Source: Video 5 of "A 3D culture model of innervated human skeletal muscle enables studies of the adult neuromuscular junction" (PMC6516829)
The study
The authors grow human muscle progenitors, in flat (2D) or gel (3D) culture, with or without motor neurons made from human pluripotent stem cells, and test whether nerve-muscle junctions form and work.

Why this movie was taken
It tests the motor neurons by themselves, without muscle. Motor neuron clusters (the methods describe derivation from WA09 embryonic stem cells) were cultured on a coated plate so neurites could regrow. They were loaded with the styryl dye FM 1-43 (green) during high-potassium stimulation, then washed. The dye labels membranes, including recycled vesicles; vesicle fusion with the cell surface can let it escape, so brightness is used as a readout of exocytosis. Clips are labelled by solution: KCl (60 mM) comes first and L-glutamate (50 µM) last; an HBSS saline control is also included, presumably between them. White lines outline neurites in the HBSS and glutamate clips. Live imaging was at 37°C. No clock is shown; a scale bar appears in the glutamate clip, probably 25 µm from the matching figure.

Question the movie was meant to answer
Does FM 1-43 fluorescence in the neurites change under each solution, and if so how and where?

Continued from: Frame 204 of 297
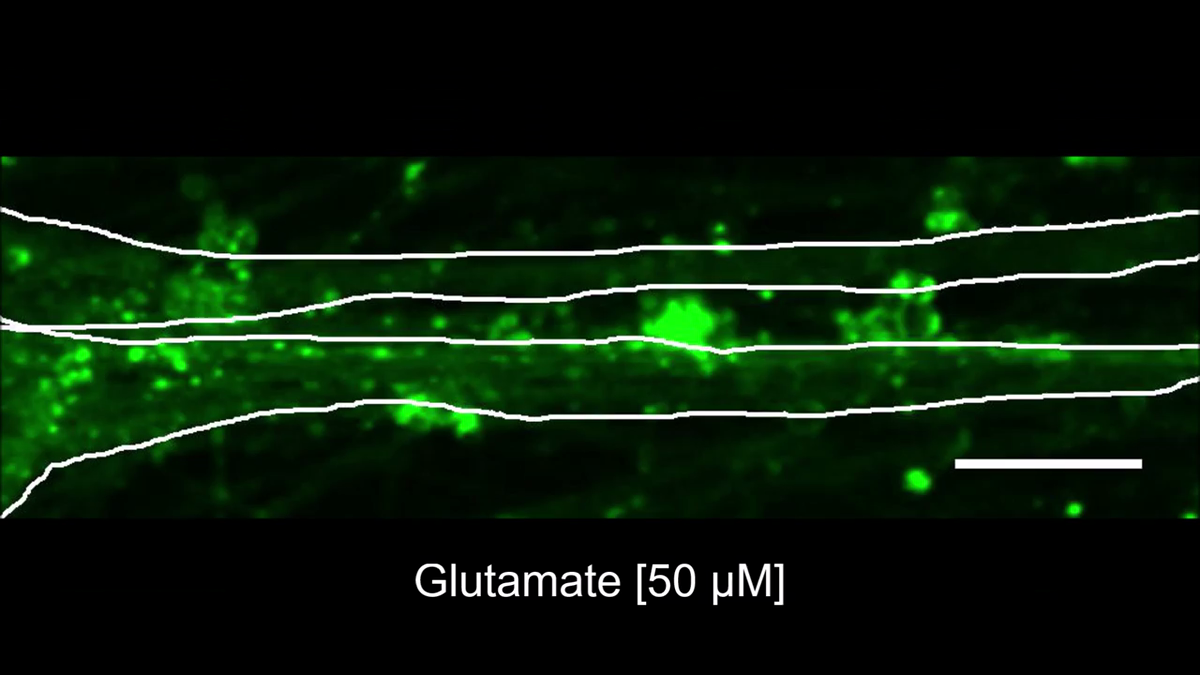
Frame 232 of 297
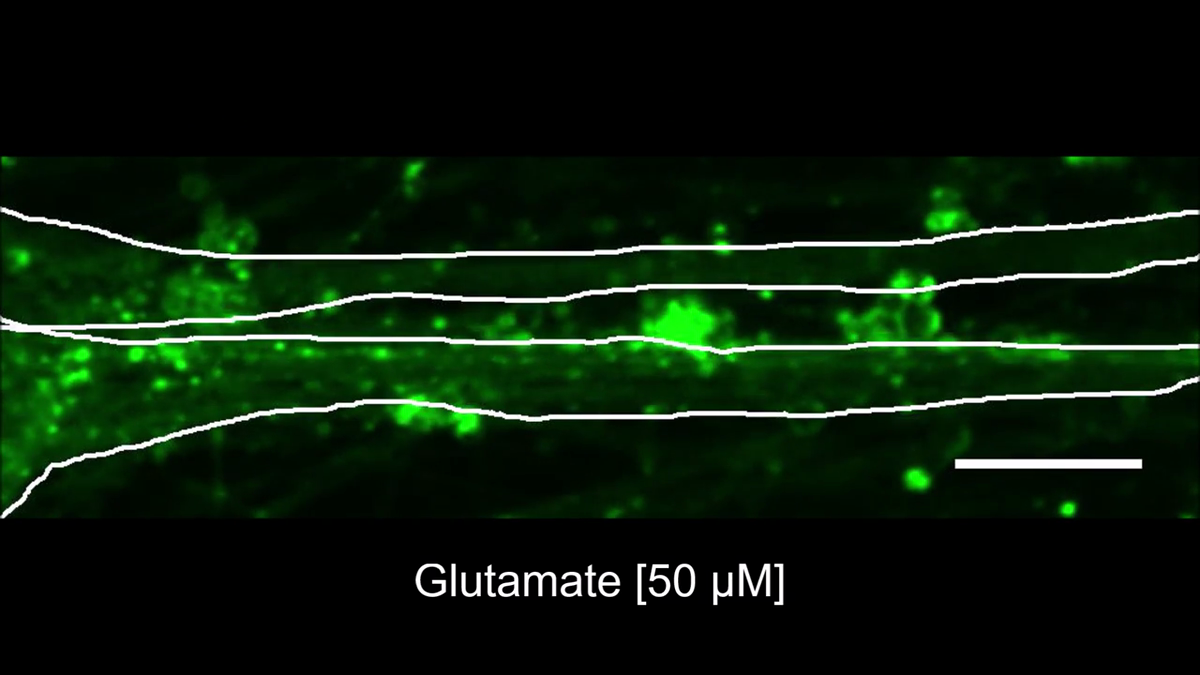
The motor neurons show no clear vesicle release so far in the glutamate clip. FM 1-43 puncta stay in place where the tracks widen and along the straighter lower track, and the faint membrane signal between them is nearly unchanged. A few puncta at the wide end look slightly softer or dimmer, but not enough to separate fusion from focus or flicker. So far this resembles the HBSS field more than KCl's sharp drop.

Glutamate may not have reached the cells yet, or these neurites may carry few functional receptors. If receptors did open, AMPA-type ones, which in other neurons desensitize within milliseconds, might depolarize the neurites too briefly to empty many vesicles. Small release could also be hidden by dye held in endosomes.

One small bright body outside the tracks wobbles back and forth while the neurite puncta stay put, so it is probably loosely attached debris rather than transported cargo.

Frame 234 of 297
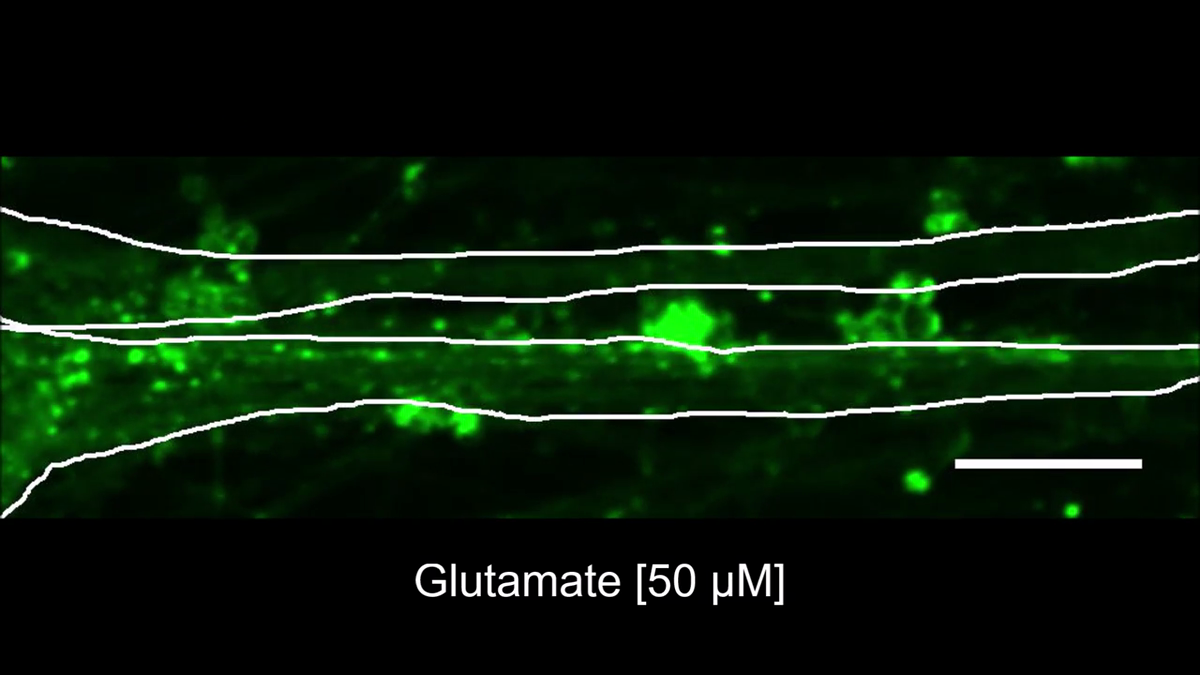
The motor neurons show the first abrupt change of the glutamate clip after about thirty nearly flat frames. It does not look like release at particular sites. FM 1-43 puncta persist in place where the tracks widen and along the lower track, and none clearly empties. The upper track and the surroundings outside the outlines dim by a few percent, while most of the lower track holds its label and several puncta look crisper.

A dip that spares one neurite and reaches unoutlined structures fits a small focus change better than vesicles fusing. Solution being added could cause such a shift, so glutamate may be arriving now, but nothing in the clip marks that moment.

Two frames are too few to rule out slow exocytosis, because a punctum probably holds many vesicles and losing a few would barely dim it. The small loose body outside the tracks shifts again without any matching movement of the neurite puncta, which supports its being debris.

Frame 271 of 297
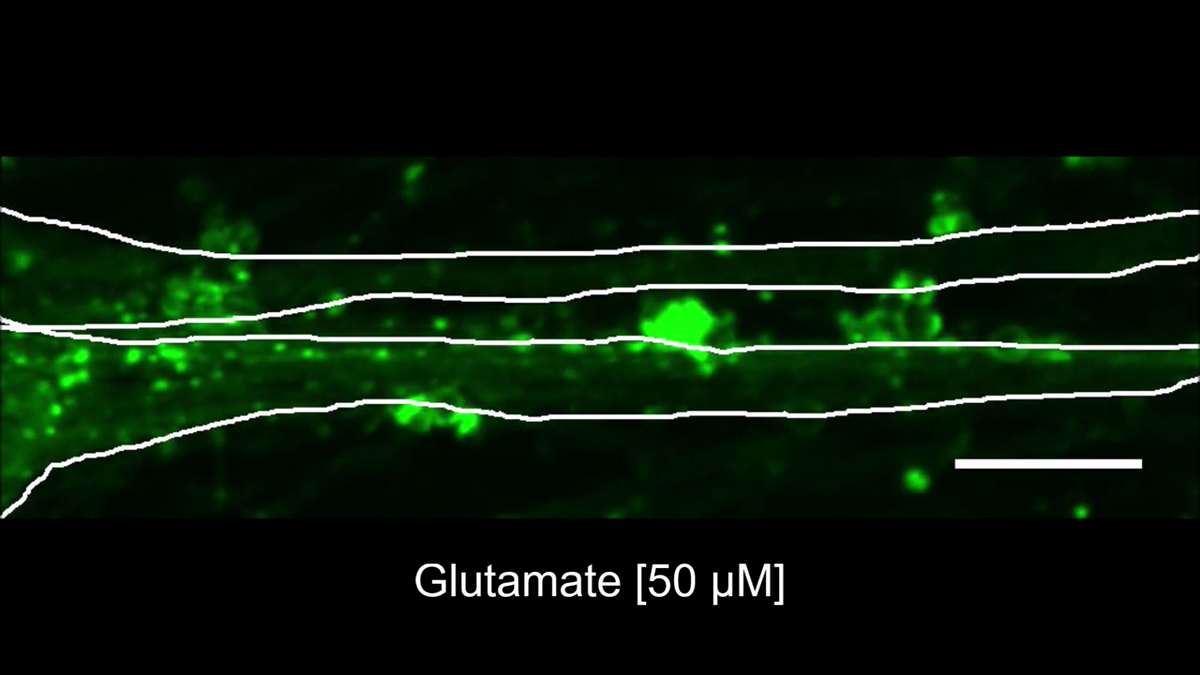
The motor neurons lose FM 1-43 clearly in this stretch, fastest just after frame 234 and more slowly later. The outlined tracks give up about a seventh of their brightness. The straight stretches lose the most, close to a fifth, whereas the wide end, where puncta are densest, loses less than a tenth. Puncta stay in place, but about one in ten loses more than half its contrast against the neurite.

The sudden onset after a flat baseline argues against bleaching alone and would fit glutamate depolarizing the neurites enough to open calcium channels and fuse vesicles. The loss is not specific to the outlined neurites, however: the ringed spheres, probably blebs, dim by a similar share, and so do structures outside the tracks, some of which may be other neurites. A slightly different focus since frame 234, shown by a hollow ring that has become clearer beside the lower track, and dye washing off surface membrane could produce much of this.

The decline exceeds the slow sinking in HBSS but stays far below the KCl loss. A glutamate response is therefore possible, but not demonstrated.

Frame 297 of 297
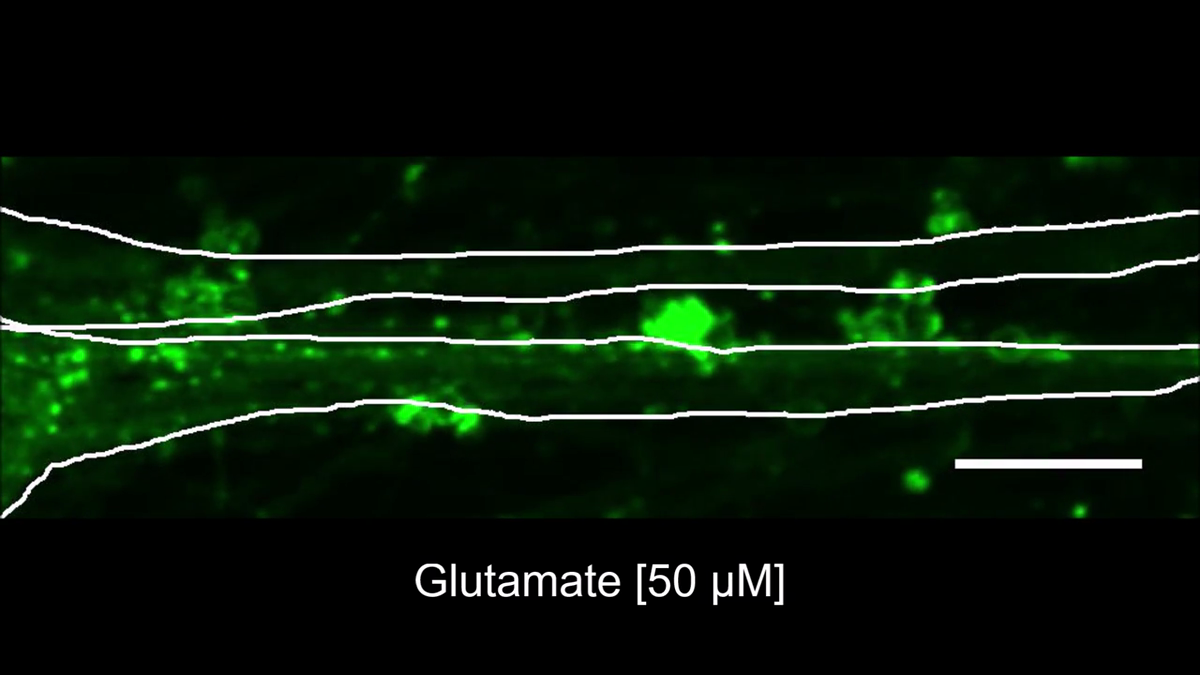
The motor neurons lose almost no more FM 1-43 as the glutamate clip ends. The outlined neurites dim by only about 3% more and level off after frame 280, as do the ringed spheres, and puncta where the tracks widen and along the lower track stay in place. A fall that starts abruptly and then flattens could mean a small releasable vesicle pool has emptied, or that loosely held surface dye has washed away after a disturbance.

Across the movie, a typical punctum loses about two thirds of its brightness in KCl, the neurites lose about 18% after frame 232 in glutamate, and about 10% in HBSS. Direct depolarization therefore probably drives some exocytosis, although focus shifts in KCl limit that conclusion. Glutamate may add a smaller release: in a companion 3D co-culture movie the same dose raises muscle calcium, and muscle alone barely responds, so related motor neurons can be excited by it. Here, equal dimming outside the outlines leaves the effect unproven. A later KCl challenge in this same field would help tell unreleased vesicles from endosomes.

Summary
Human motor neurons, grown without muscle, hold FM 1-43 in puncta along neurites that probably run in bundles. Some puncta are probably recycled vesicles, others endosomes. Depolarization should open calcium channels and drive vesicle fusion, letting dye escape.

Times are frame numbers because there is no clock, and the KCl clip holds each image about six frames, so frame counts cannot be compared between clips. In KCl (frames 1–139), labelling is flat to frame 30, then drops in steps at frames 31 and 43, leaving a typical punctum at just over half its brightness. Slower, shared fading follows without a clear plateau, to about a third. At frame 43 several membrane rims turn into faint discs, and by frame 85 the upper-left sphere and the oval become fuller rings, which vesicle release cannot explain, so focus shifted.

In HBSS (a new field, frames 145–202), puncta stay put and signal sinks evenly by about 10%. In glutamate (another field, frames 204–297), signal is nearly flat until frame 233, drops abruptly at frames 234–235, keeps falling and levels off after frame 280, about 18% down. The straight stretches lose most; the wide end, rich in puncta, loses least.

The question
The movie answers partly. FM 1-43 falls most in KCl, across puncta, tracks and rims alike, with the upper-left bundle and the dense central patch losing less. The sudden onset supports a response to KCl and probably includes exocytosis, but the focus shift makes its size uncertain. HBSS shows a slow loss shared by puncta and diffuse label. Glutamate gives a loss along the outlined neurites that is larger than in HBSS and starts abruptly after a flat baseline, so bleaching alone is unlikely. Structures outside the outlines fade by a similar share and focus changes at the onset, so release is possible rather than shown. Different fields, unknown timing and no marked moment of solution addition prevent a firm comparison; repeats with focus control and calcium-free solution are needed.

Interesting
1. Motor neurons concentrate FM 1-43 puncta where tracks meet or widen, without muscle (frames 1, 232). They may assemble release sites before meeting a target, or endosomes may simply collect there. I am confident of the clustering, but not its identity. In glutamate this wide end keeps its dye best, which favours unreleased or endosomal dye, unless focus favoured it. Staining for synapsin and bassoon, plus synaptophysin-pHluorin imaging, would test this.

2. The dense KCl patch keeps more dye than the rest of the network (frames 1, 85): about two thirds against less than half at frame 85. Bright puncta elsewhere are not spared. The patch could hold reluctant vesicles or endosomes. The upper-left bundle, which came into better focus, also keeps more, so focus may exaggerate the difference; its cause is a guess. Repeated KCl pulses, calcium-free controls and Rab5/Rab7 or lysosomal markers would separate these.

3. Hollow, rim-stained spheres lie among the neurites. In the KCl field several lose their rims in one step at frame 43, while the upper-left one becomes a fuller ring by frame 85. They may be blebs from stressed neurites, perhaps swelling, but focus is the likelier cause of this change. Z-stacks with an annexin V or viability dye and an osmolarity-matched sodium control would test this.

